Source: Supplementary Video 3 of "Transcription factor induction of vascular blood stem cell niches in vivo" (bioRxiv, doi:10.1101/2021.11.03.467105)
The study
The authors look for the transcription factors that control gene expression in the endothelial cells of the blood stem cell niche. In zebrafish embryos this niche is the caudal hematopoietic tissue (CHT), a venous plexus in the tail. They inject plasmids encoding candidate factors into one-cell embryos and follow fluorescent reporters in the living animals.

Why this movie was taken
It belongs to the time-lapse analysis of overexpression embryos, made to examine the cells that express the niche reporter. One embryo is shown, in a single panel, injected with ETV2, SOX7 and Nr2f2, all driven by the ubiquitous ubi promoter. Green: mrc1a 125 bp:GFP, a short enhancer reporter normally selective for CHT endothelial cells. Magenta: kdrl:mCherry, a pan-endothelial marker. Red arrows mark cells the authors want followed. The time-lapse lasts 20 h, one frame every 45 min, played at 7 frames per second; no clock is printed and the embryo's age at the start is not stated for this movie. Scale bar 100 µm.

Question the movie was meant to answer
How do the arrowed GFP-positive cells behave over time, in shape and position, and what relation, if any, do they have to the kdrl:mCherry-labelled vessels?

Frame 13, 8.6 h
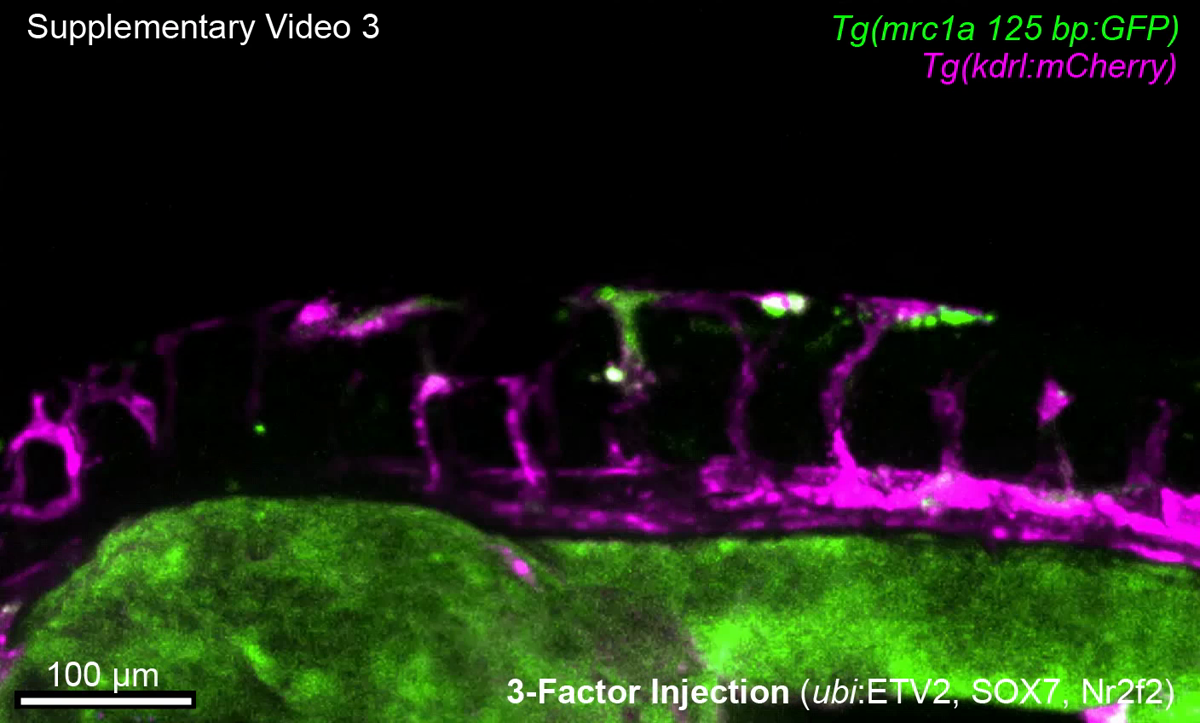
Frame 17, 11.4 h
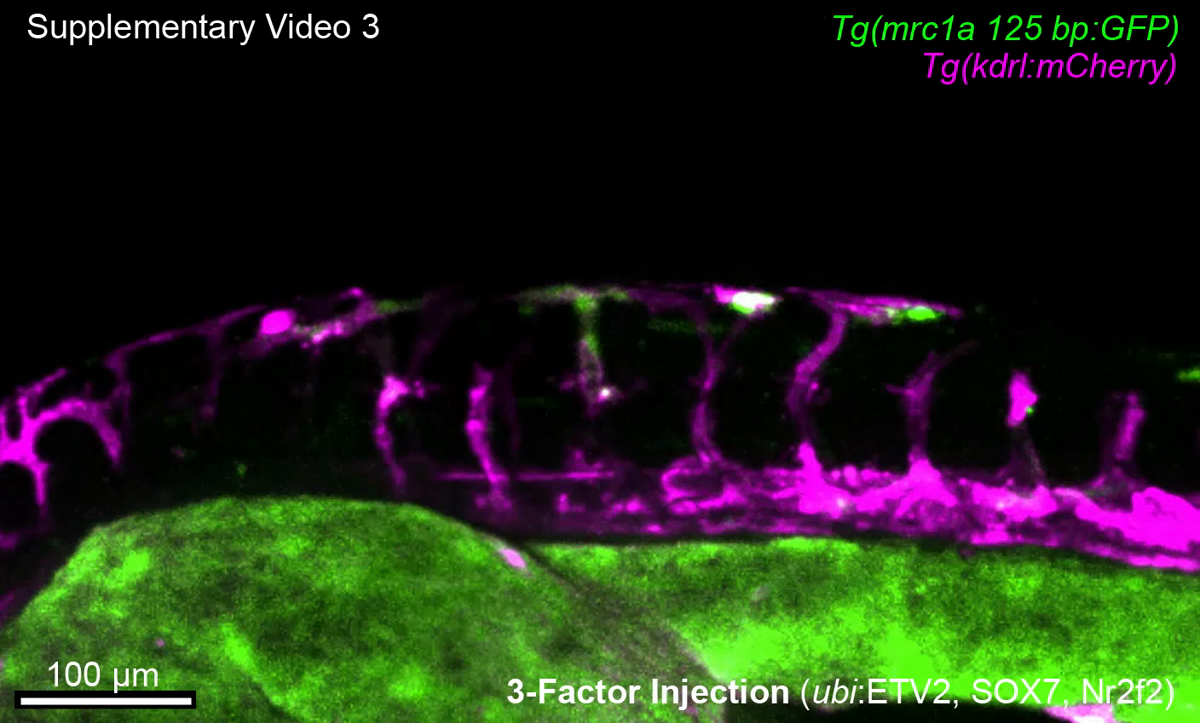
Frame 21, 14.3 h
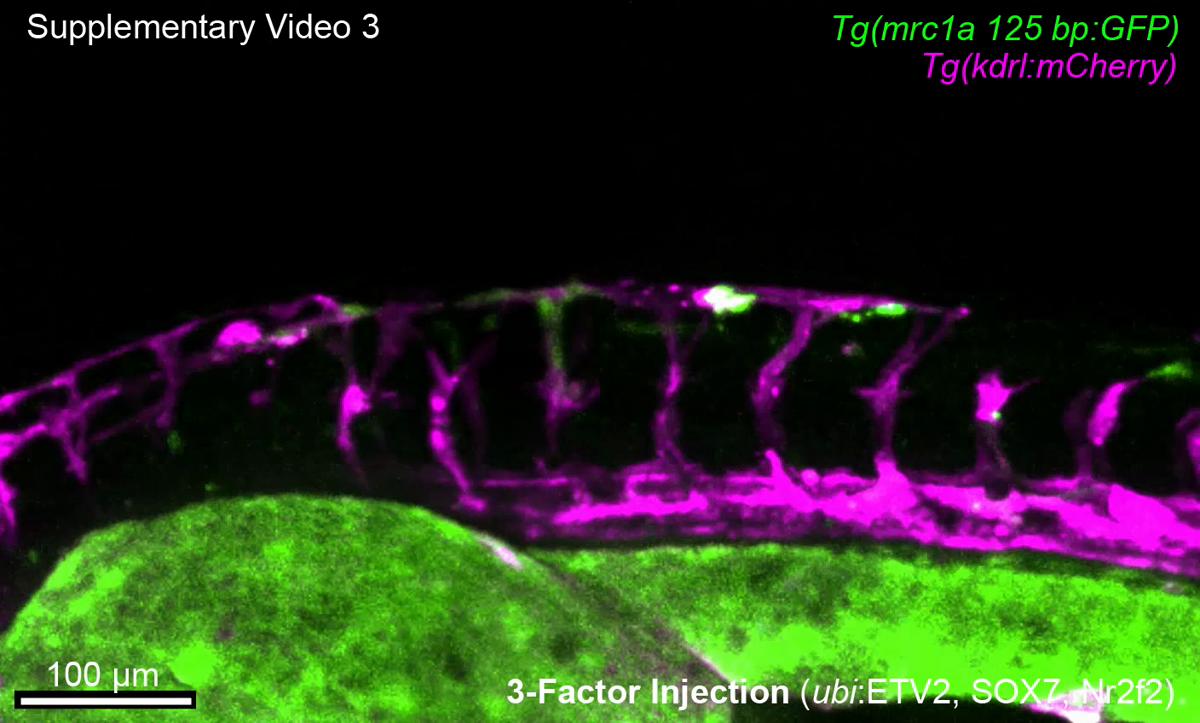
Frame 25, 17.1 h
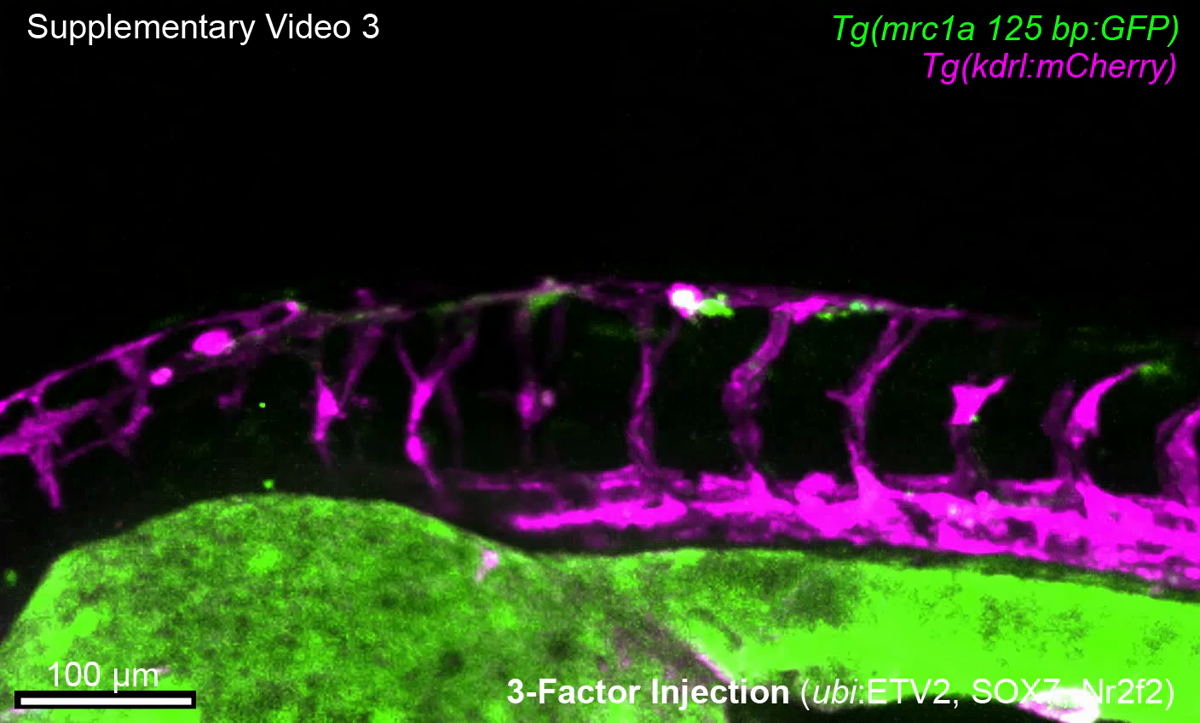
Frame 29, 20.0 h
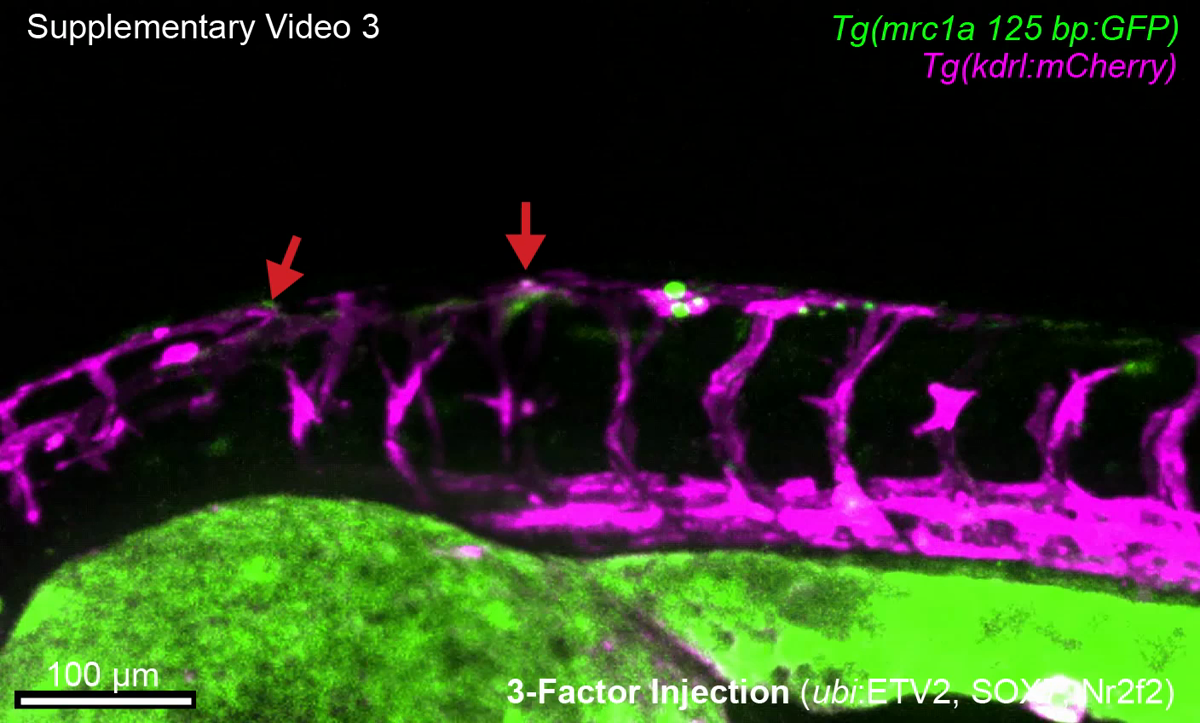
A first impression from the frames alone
A double-positive round body loses mrc1a:GFP but keeps kdrl:mCherry for about 8 h, as an acidified engulfed corpse might. Seen: the small round body at the cell's base carries both reporters, loses most GFP by about 12.1 h, and stays round and mCherry-positive to 20.0 h without spreading or joining a vessel. Established: acid quenches GFP, while mCherry is relatively resistant to acid and to lysosomal degradation. Inference: the reporter switch may not be gene regulation. The foot could have engulfed a fragment of the arrowed cell and be holding it in an acidic compartment. This would make a newly integrating endothelial cell a phagocyte. The GFP-rich beads that form farther back at 18.6-20.0 h keep GFP, as un-acidified debris would. A living, rounded second cell that turned off the enhancer remains possible.

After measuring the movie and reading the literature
Fragments beside a converting cell lose green abruptly
At the base of one cell that joins a zebrafish blood vessel, one small double-coloured spot lost its green but not the red signal at its place within 45 minutes, which could be digestion or one piece replacing another, and the round body that then lasts eight hours cannot be shown to be that spot.

What cannot be tested comes first: this movie has no pH, membrane, death or macrophage marker and one frame per 45 minutes. The only other movie opened with both reporters, Video 6, did not repeat the event.

The embryo carries a niche reporter (GFP) and a vessel reporter (mCherry), and muscle-like cells forced to express endothelial factors stretch and join vessels. The first reader saw a round body at the base of one such cell lose GFP, keep mCherry for eight hours, and proposed an acidified, swallowed corpse.

The pixels show at least three objects. A left bead, bright in both colours from about frame 5, is gone at frame 17; its GFP sum falls from 47,198 to 2,195, and the mCherry left there is diffuse, perhaps the foot's side process. A smaller right spot is bright in both colours at frame 17. At frame 18 peak GFP is 17 instead of 199 while peak mCherry is 220 instead of 214, partly clipped. The stalk and the trunk do not dim. This is 1 spot, 1 interval, 1 embryo.

The third object lasts from frame 18 to 29. Its GFP is low from the start; its green-to-magenta ratio falls late, from 0.39 to 0.14. It keeps more GFP than the foot beside it, and a dark valley separates the two at 17-20 h. Two lobes at frame 18 are equally near the expected position of the right spot, so the link is unresolved; the other lobe merges into the foot.

In the main movie 2 of 58 spot observations met the loss criterion and 0 of 57 in reverse. In Video 6 a similar scan gave 4 of 559 forward and 11 of 550 reversed; the forward hits look like green protrusions or patches moving over a bright vessel wall. Movement can therefore imitate the switch, which lowered my estimate of acidification from 0.4 to 0.3 and raised exchange of objects to 0.5. Acid remains possible: stable GFP cannot vanish in 45 minutes through enhancer shut-off (established knowledge), mCherry at the place shows no dip, and GFP quenching with mCherry kept is the basis of a published probe. Endothelial engulfment is known in general; a macrophage is another candidate.

The paper reports shape change and integration, and for Video 5 that a cell dies or fragments; Figures 3 and 4 and Extended Data Figures 7, 8 and 10 do not show this event. Apparent death of Etv2-converted muscle cells is published.

Verdict: one rapid local loss of GFP is seen; its cause is untested, and an eight-hour corpse held in the foot is not shown.

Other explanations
1. Acid quenching or degradation of fragment R, by foot or by an unlabelled macrophage. For: complete within 45 min, mCherry kept, stalk and trunk not dimmed; stable GFP cannot vanish so fast by enhancer shut-off (established knowledge); eGFP quenches and mCherry persists in phagosomes; cells in Video 5 fragment. Against: one event, link ambiguous, not repeated in Video 6. About 0.3 in all; about 0.1 with the foot as phagocyte. Macrophages visit ectopic cells in Video 7 and Extended Data Fig 10d, at a later age.
2. P as an acid corpse held in the foot for 8 h. For: round, late ratio fall 0.39 to 0.14. Against: dark valley between P and foot, GFP low from the start, P keeps more GFP than the foot. Neither GFP point excludes acid. About 0.08.
3. Enhancer shut-off in a living rounded cell or side sprout. For P: slow change; stalk GFP also falls, 16,106 to 7,405 over frames 18-20, but its mCherry falls too, so movement contributes; side branches at this level on other vessels. About 0.4 for P. For R: too fast, about 0.05.
4. Focus, drift, bleaching, display: drift of 7.5 px corrected; no whole-field change; a depth shift should lower both colours. About 0.15.

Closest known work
Nearest opened: PMC3708712 (keyword passages). Etv2 in zebrafish converts fast muscle to endothelium; some GFP+ fibres change shape and then appear to undergo apoptosis, as do vessel sprouts. Same: conversion with death. What is left as new: only the unproven single loss of GFP with local mCherry kept.
PMC11024195 (opened by keyword): mCherry-eGFP probe, eGFP quenched in acidic phagosomes, mCherry resistant. Same colour logic; different: one fusion protein in engineered cells, not two transgenes in an embryo.
PMC5712531 (opened by keyword): review; endothelial cells can engulf apoptotic cells. Different: general statement.
PMC6031709 (not opened, search abstract): endothelial apoptosis in zebrafish brain vessel pruning.
PMC6695441 (not opened, search abstract): phagocytosis by many normal tissue cell lines.

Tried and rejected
One continuous body that loses GFP and then persists: not supported, three objects and an ambiguous link. Whole-field GFP dimming at frame 18: rejected. Repeated frame as cause: frames 11-12 only. Main-movie scan as proof of rarity: withdrawn, because the similar scan in Video 6 gave more reversed than forward hits. Beads farther back as a neutral-debris control that forms at 18.6-20 h: not accepted; lumps with GFP are in that cluster from about frames 9-13, look saturated, and were not measured.

